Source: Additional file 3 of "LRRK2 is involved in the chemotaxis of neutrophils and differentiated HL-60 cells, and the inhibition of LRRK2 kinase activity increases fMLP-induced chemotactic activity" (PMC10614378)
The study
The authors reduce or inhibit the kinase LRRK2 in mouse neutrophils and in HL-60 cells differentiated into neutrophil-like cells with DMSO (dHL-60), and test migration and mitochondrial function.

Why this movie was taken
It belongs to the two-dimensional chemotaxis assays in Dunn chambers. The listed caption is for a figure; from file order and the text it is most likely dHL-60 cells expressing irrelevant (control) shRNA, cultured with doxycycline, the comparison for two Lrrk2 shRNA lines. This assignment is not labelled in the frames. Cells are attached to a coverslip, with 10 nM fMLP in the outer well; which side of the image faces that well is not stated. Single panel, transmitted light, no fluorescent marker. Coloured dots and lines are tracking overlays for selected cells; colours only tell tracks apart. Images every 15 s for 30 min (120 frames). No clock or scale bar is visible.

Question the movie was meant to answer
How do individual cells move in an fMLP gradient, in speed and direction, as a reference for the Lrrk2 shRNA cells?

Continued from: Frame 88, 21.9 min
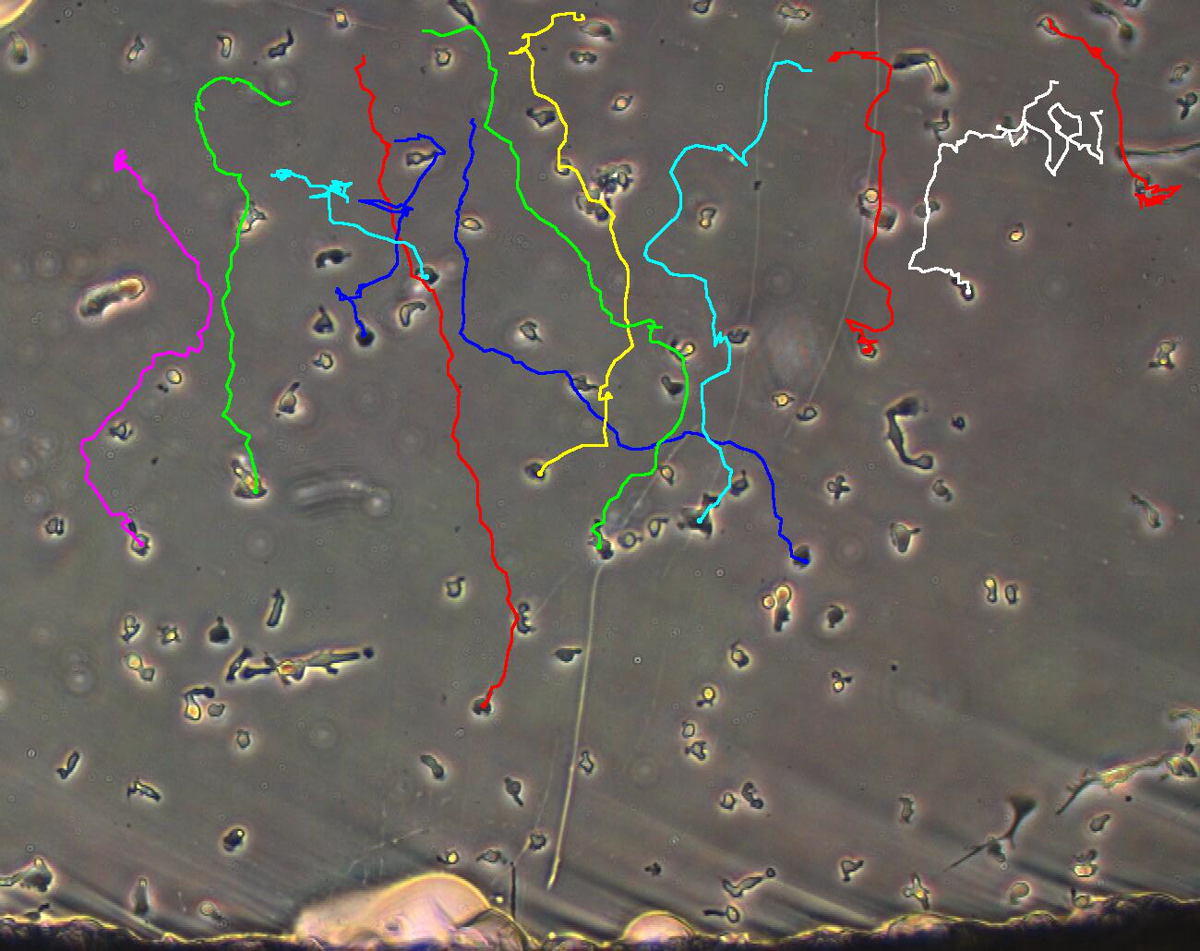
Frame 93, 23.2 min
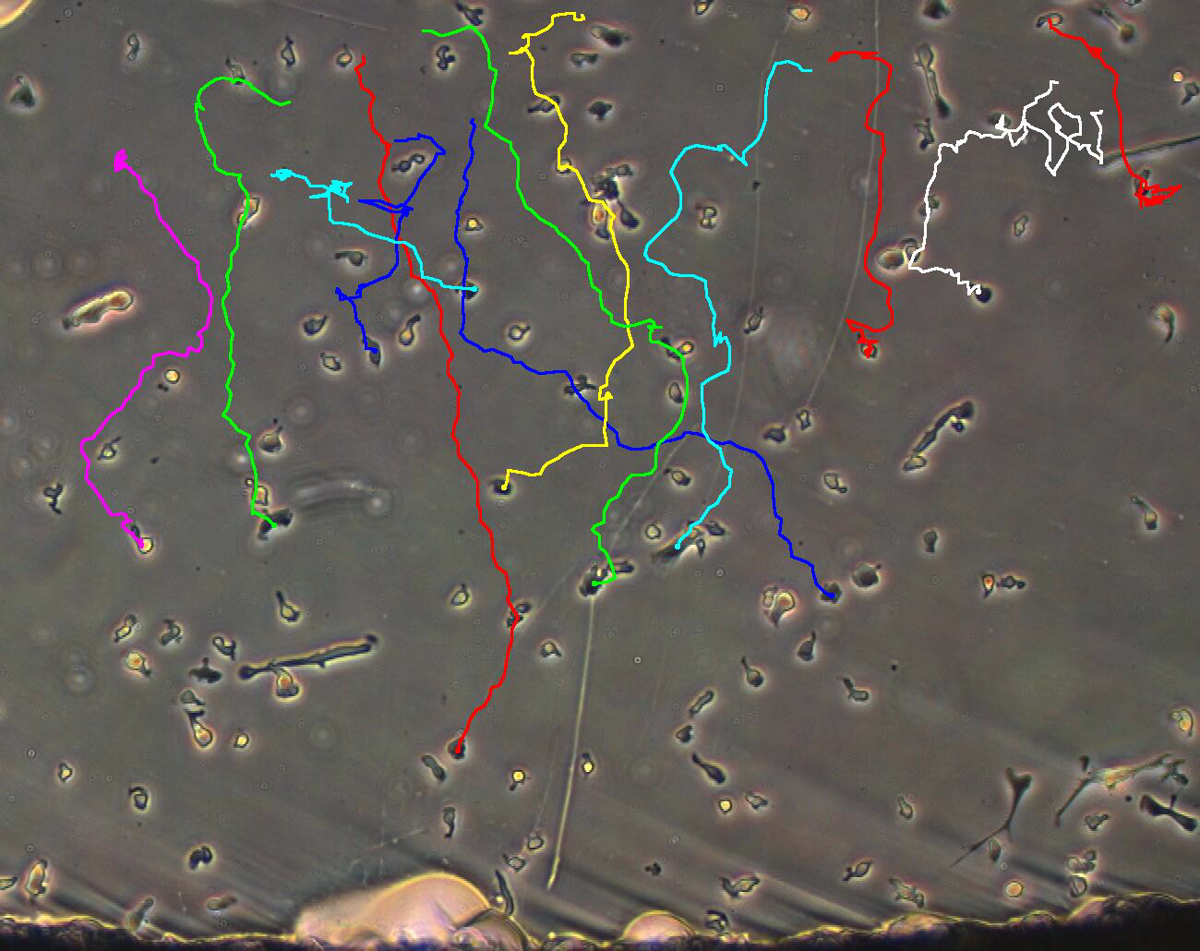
Competing fronts are resolving in the large bent cell to the right of the crowd. Its end farther from the dark chamber edge extended outward while the middle straightened, mostly from 22.4 min, so the C-shape became an oblique bar by 23.2 min. Outward pull at opposing ends, with cortical tension drawing the middle taut, would explain this. Both ends remain broad and the cell has shifted only a little, so neither has clearly become the rear.

The edgeward bias persists but is looser. The straight runner, the long-distance runner, a left-hand cell and two in the crowd gain ground, several obliquely. One of the crowd cells narrows into a stretched form as it advances. The recently recruited left-hand cell and the detouring crowd cell go mainly sideways, while the far-left tracked cell stalls and brightens, probably from rounding up as its front weakens.

The long bar and its branched neighbour are visibly distinct again: a bright, rounded body now hangs beside the bar, supporting overlap over fusion.

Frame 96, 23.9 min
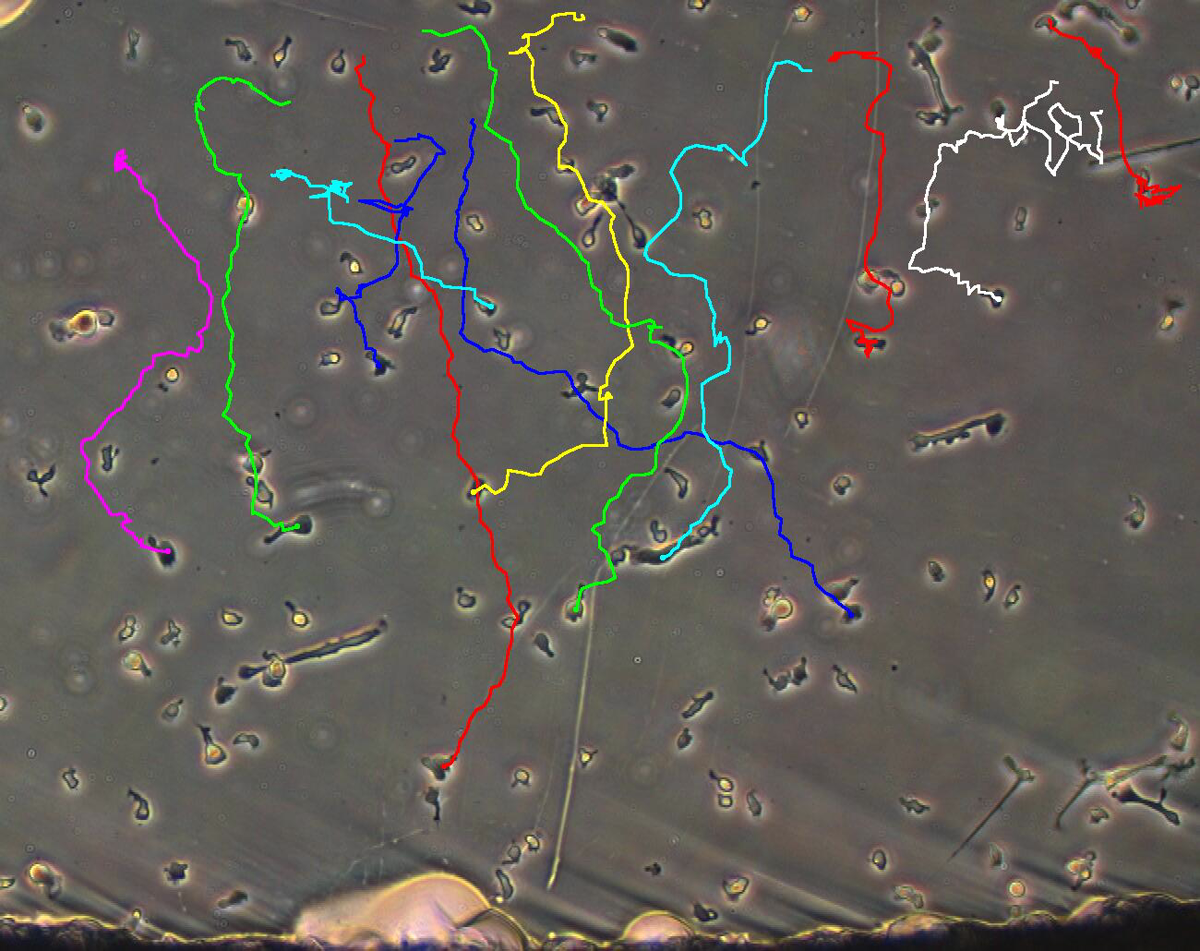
The bar-shaped cell to the right of the crowd is starting to break its deadlock. One broad, dark end advanced sideways while the other was drawn away from the dark chamber edge, so the bar swung to lie nearly parallel to that edge, only slightly longer. The second end is therefore slipping, and the first is probably becoming the front.

Edgeward bias continues but remains loose. The straight runner, the long-distance runner, one crowd cell and the late-recruited left-hand cell gained ground, the last two runners obliquely. The detouring crowd cell went sideways. The stalled far-left cell flattened and darkened by 23.7 min while moving sideways, showing that its front weakened only briefly. Its tracked left-hand neighbour narrowed its rear into a thin tail behind a broad, sideways-moving front.

Near the edge, a forked cell thinned sharply by 23.4 min, lost one arm and kept its long tail tip fixed, suggesting contraction against an unreleased adhesion. The long bar's far tip swung away from the edge as its bright neighbour moved onto it, again consistent with overlap.

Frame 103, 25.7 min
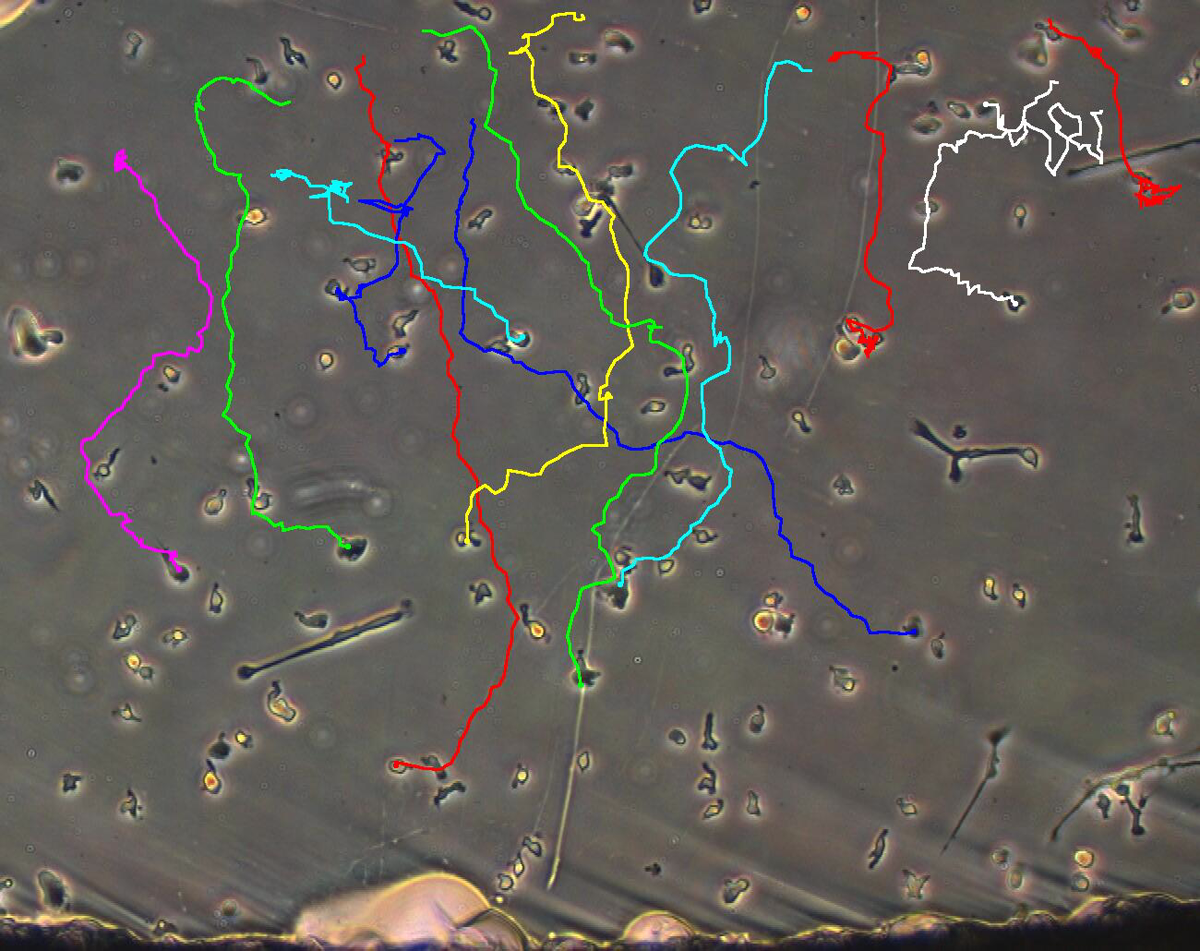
Steering corrections and retained adhesions now dominate. The detouring crowd cell turns toward the dark chamber edge, and its leading crowd neighbour runs strongly the same way, while the late-recruited left-hand cell continues obliquely. Conversely, the straight runner and long-distance runner swing sideways, so even persistent fronts remain loosely biased. The left-hand cell with the thin tail draws it in by 24.2 min, then continues sideways behind a broad, dark front, coupling rear retraction to protrusion.

The bar-shaped cell right of the crowd bends, thins in its middle and becomes three-armed by 25.5 min. One end advances sideways and edgeward, but the opposite end splits and stays attached, so its brief slip has ended and competing protrusions probably persist.

The bright neighbour leaves the long bar between 24.7 and 25.2 min, confirming overlap. The bar's knobbed end holds while its other tip extends, leaving a longer, thinner cell: renewed protrusion without rear release. Near the edge, another cell's tail tip also remains fixed as its head moves away from the edge.

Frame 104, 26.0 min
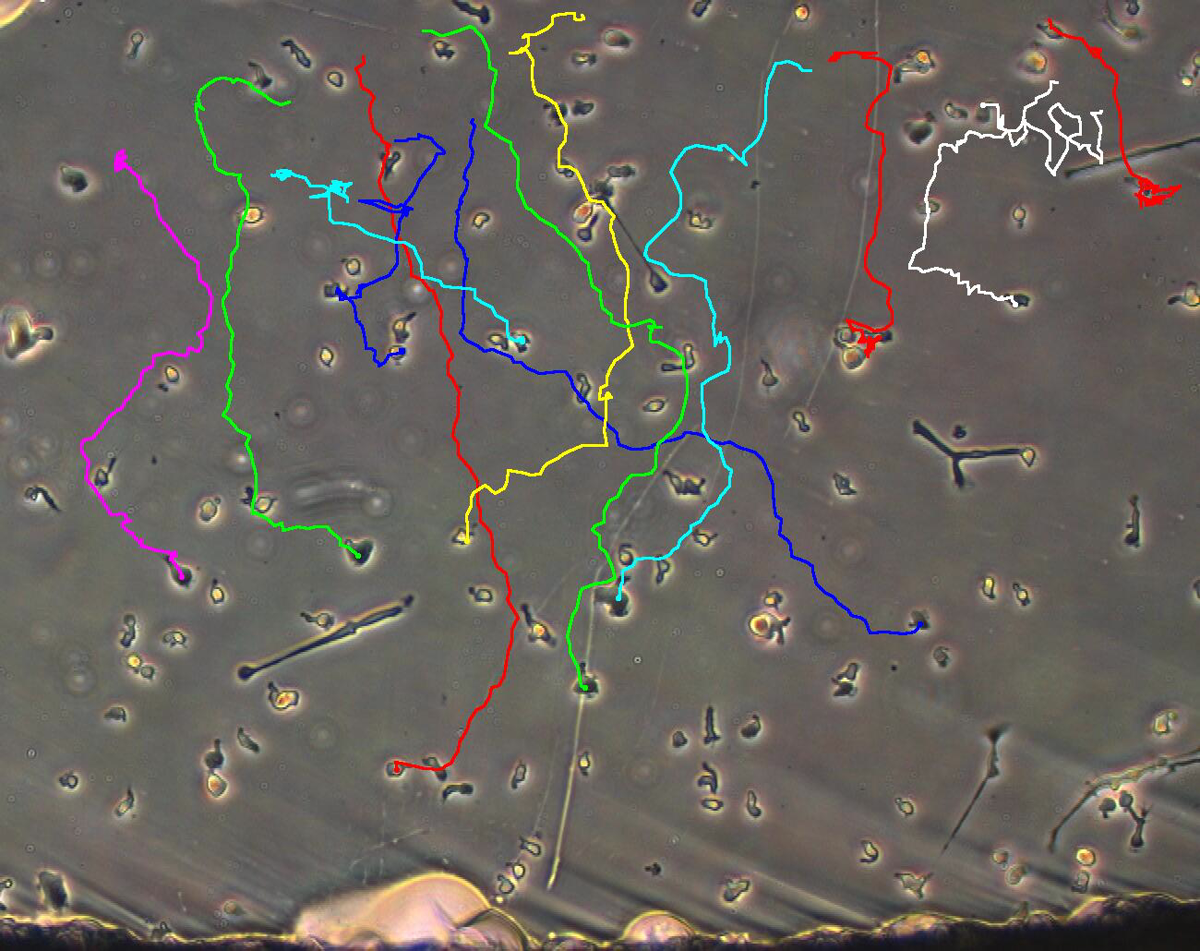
Front and rear stay coupled in the tracked cells on the left over this 15-s step, while several smaller neighbours remodel faster than they travel. The far-left tracked cell advances toward the dark chamber edge with its narrow tail following, and the next one moves obliquely edgeward behind a broad, dark front, so its sideways swing is easing, probably as actin protrusion is re-biased along that front. Another crowd cell also steps edgeward. By contrast, the detouring crowd cell stops and draws its dark, spread body into a compact, bright one, so its front has probably collapsed. Its leading neighbour barely moves, the straight runner hardly progresses, and the long-distance runner edges slightly back; steps this small may be only wandering.

Below the long bar, an elongated cell contracts into a compact, bright body with a short tail, probably under myosin II tension. Nearby, a small rounded cell appears to flatten and elongate as a dark cell advances edgeward, its tail trailing, to meet another. The bar's knob holds while its opposite tip swings slightly away from the edge, so it still pivots on one retained adhesion. The three-armed cell is unchanged, its attachments apparently still balanced.

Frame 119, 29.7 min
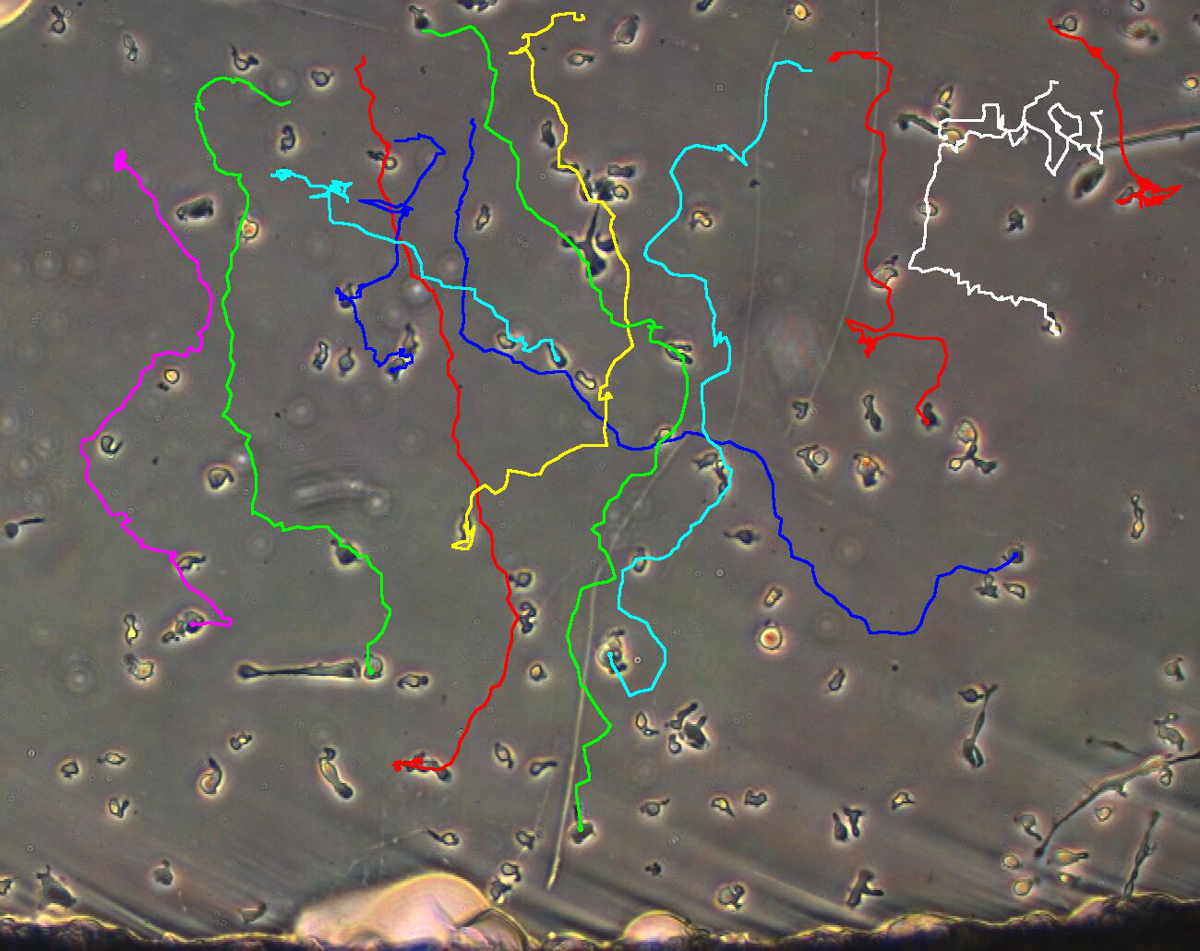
Long-retained adhesions partly give way as the movie nears its end. The three-armed cell drew in its two long arms between about 26.2 and 26.7 min, cutting its span by about 40%, but it stayed branched. It then kept three ends that bent and re-spread to 29.7 min without one becoming a clear front, so its pull was rebalanced rather than resolved. The long bar lost its free end in the same period, shortening by about a third and buckling while its knob held. Adhesion failure at the tip under myosin II tension probably explains this. The cell straightened, swung parallel to the dark chamber edge and shrank to little more than half its former length by 28.5 min, then lengthened again without relocating.

Edgeward bias persists, but fewer cells express it steadily. The leading crowd cell and the broad-fronted left-hand cell advanced about four cell lengths, the latter ending against the bar's tip. A right-hand cell stalled for minutes first went sideways, then turned edgeward after about 28 min, so its polarity machinery was intact. Conversely, the detouring crowd cell looped back, another crowd cell advanced and then curled back, the far-left tracked cell reversed sideways, the long-distance runner went sideways and away, and the straight runner stayed put. Contact, receptor adaptation or wandering could weaken steering. Decay of the gradient is less likely, because Dunn-chamber gradients have reported half-lives of 10-30 h (PMC3001854).

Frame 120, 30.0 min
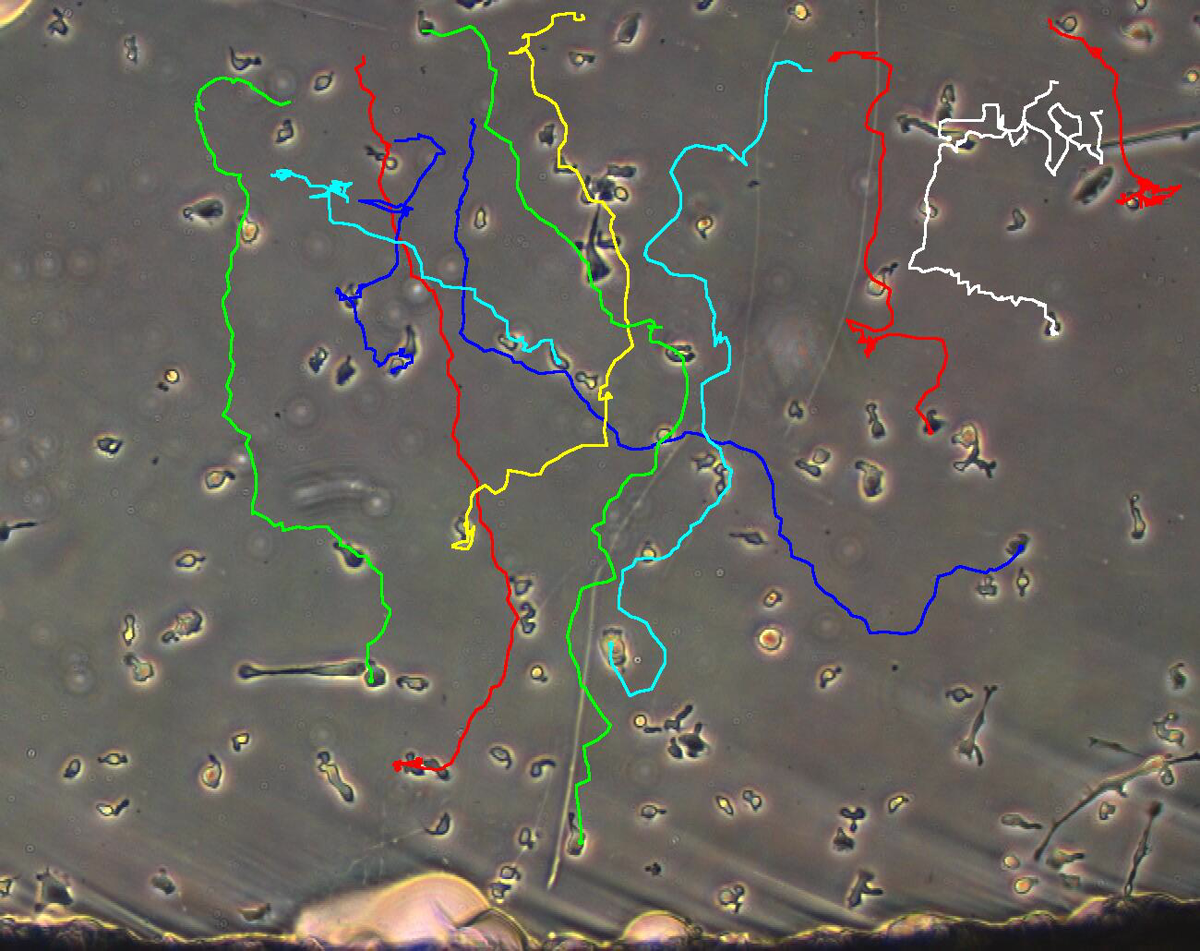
The population ends the movie still crawling, with an edgeward bias but no uniform heading. Over these last 15 s, the leading crowd cell and the right-hand cell that had recovered its direction advance slightly toward the dark chamber edge, the former drawing out a narrow rear. The long-distance runner edges away, while the straight runner and detouring crowd cell stay put. The broad-fronted left-hand cell remains against the long bar's tip, and the bar itself is unchanged. The far-left tracked cell is still present, so its missing trail means only that tracking stopped.

Untracked cells remain dynamic: a dark, elongated cell on the left contracts into a rounded body with a short tail, whereas another flattens into a dark wedge.

All twelve trails still displayed finish nearer the edge than they began, by about one to 26 cell lengths, despite stalls and loops. That unanimity is partly selection: five of the original 17 trails are gone, and three of those belonged to cells that left the field after moving away from the edge. The movie still supports a chemotactic reference of biased but imperfect steering, though selected tracks and an unmarked source leave it inferential, and LRRK2's contribution requires the knockdown comparison.

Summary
Neutrophil-like dHL-60 cells crawl by coupling an actin-driven front to a contracting rear. In neutrophils, fMLP receptors bias where Rac builds that front, and myosin II pulls the rear in. Here the adherent cells began with mixed shapes (0.0 min) and mixed headings (0.8 min). By 4.5 min many were curving toward the dark chamber edge, and by 8.3 min several held that course for several cell lengths. In the 12 cells tracked to the end, net edgeward travel was 0.43 of the path length before 7.6 min, 0.60 from 7.6 to 15.2 min, 0.43 to 22.7 min and 0.29 after that. Wandering fronts were re-steered at 12.1 and 19.4 min, and late responders joined at 8.3 and 18.7 min.

Rear release varied. One tail let go within 15 s (by 11.3 min). Another foot began to slip at about 14.5 min, and its shortened process still trailed at 18.7 min. A long bar-shaped cell kept one end fixed to 30.0 min. Cells also rounded and re-spread within 15–60 s. After about 25 min several runners stalled, looped or turned sideways, while others still advanced.

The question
The movie answers this partly. The tracked cells were motile, strongly uneven and biased toward one side. Their median speed ranged from about 0.6 to 1.2 cell lengths per minute. The straight runner covered about 22 cell lengths net by 23.2 min, then went sideways and stalled from about 25.7 min. A far-right cell mostly jittered after 10.1 min. All 12 trails still displayed at 30.0 min end nearer the edge, but three of the five trails no longer shown belonged to cells that left the field after moving away from it.

Chemotaxis is the likely reading. A control recording from the same study's MLi-2 series, filmed in the same layout, shows its tracked cells biased toward the same side. However, the source side and scale are unmarked, no uniform-fMLP control is shown, and the tracked cells were selected. LRRK2's role cannot be judged from this movie.

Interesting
1. Rear release, rather than protrusion, may limit some cells. The bar-shaped cell extended, collapsed by about a third, regrew and collapsed again between 16.4 and 30.0 min, while its knobbed end stayed within a fraction of a cell length. The fixed end is clear; unreleased integrin adhesion is a guess. A three-armed cell likewise kept competing ends to 29.7 min. Imaging adhesions and myosin light chain, or blocking β2 integrins or ROCK, would test it.

2. Some unusually large cells behave differently from the small, fast ones. One, anchored at 10.1 min, freed itself and moved away from the edge. They might be incompletely differentiated or multinucleate; confidence is low, as few were followed. Tracking every cell, with CD11b, fMLP receptor and DNA staining, would test this.

3. Directional steering loosens late, although most cells keep moving. Decay of the gradient is unlikely, because Dunn-chamber gradients have reported half-lives of 10–30 h (PMC3001854), and one crowd cell kept advancing. Receptor adaptation, contact or the cells' own changes to local fMLP remain possible. The six cells followed to the end in the MLi-2-series control also became less edgeward in their last quarter, so the loosening may belong to the assay rather than to this field. Confidence is moderate for these tracks and low for the population. A fluorescent tracer for the gradient, sparse seeding and unselected tracking would separate the causes.

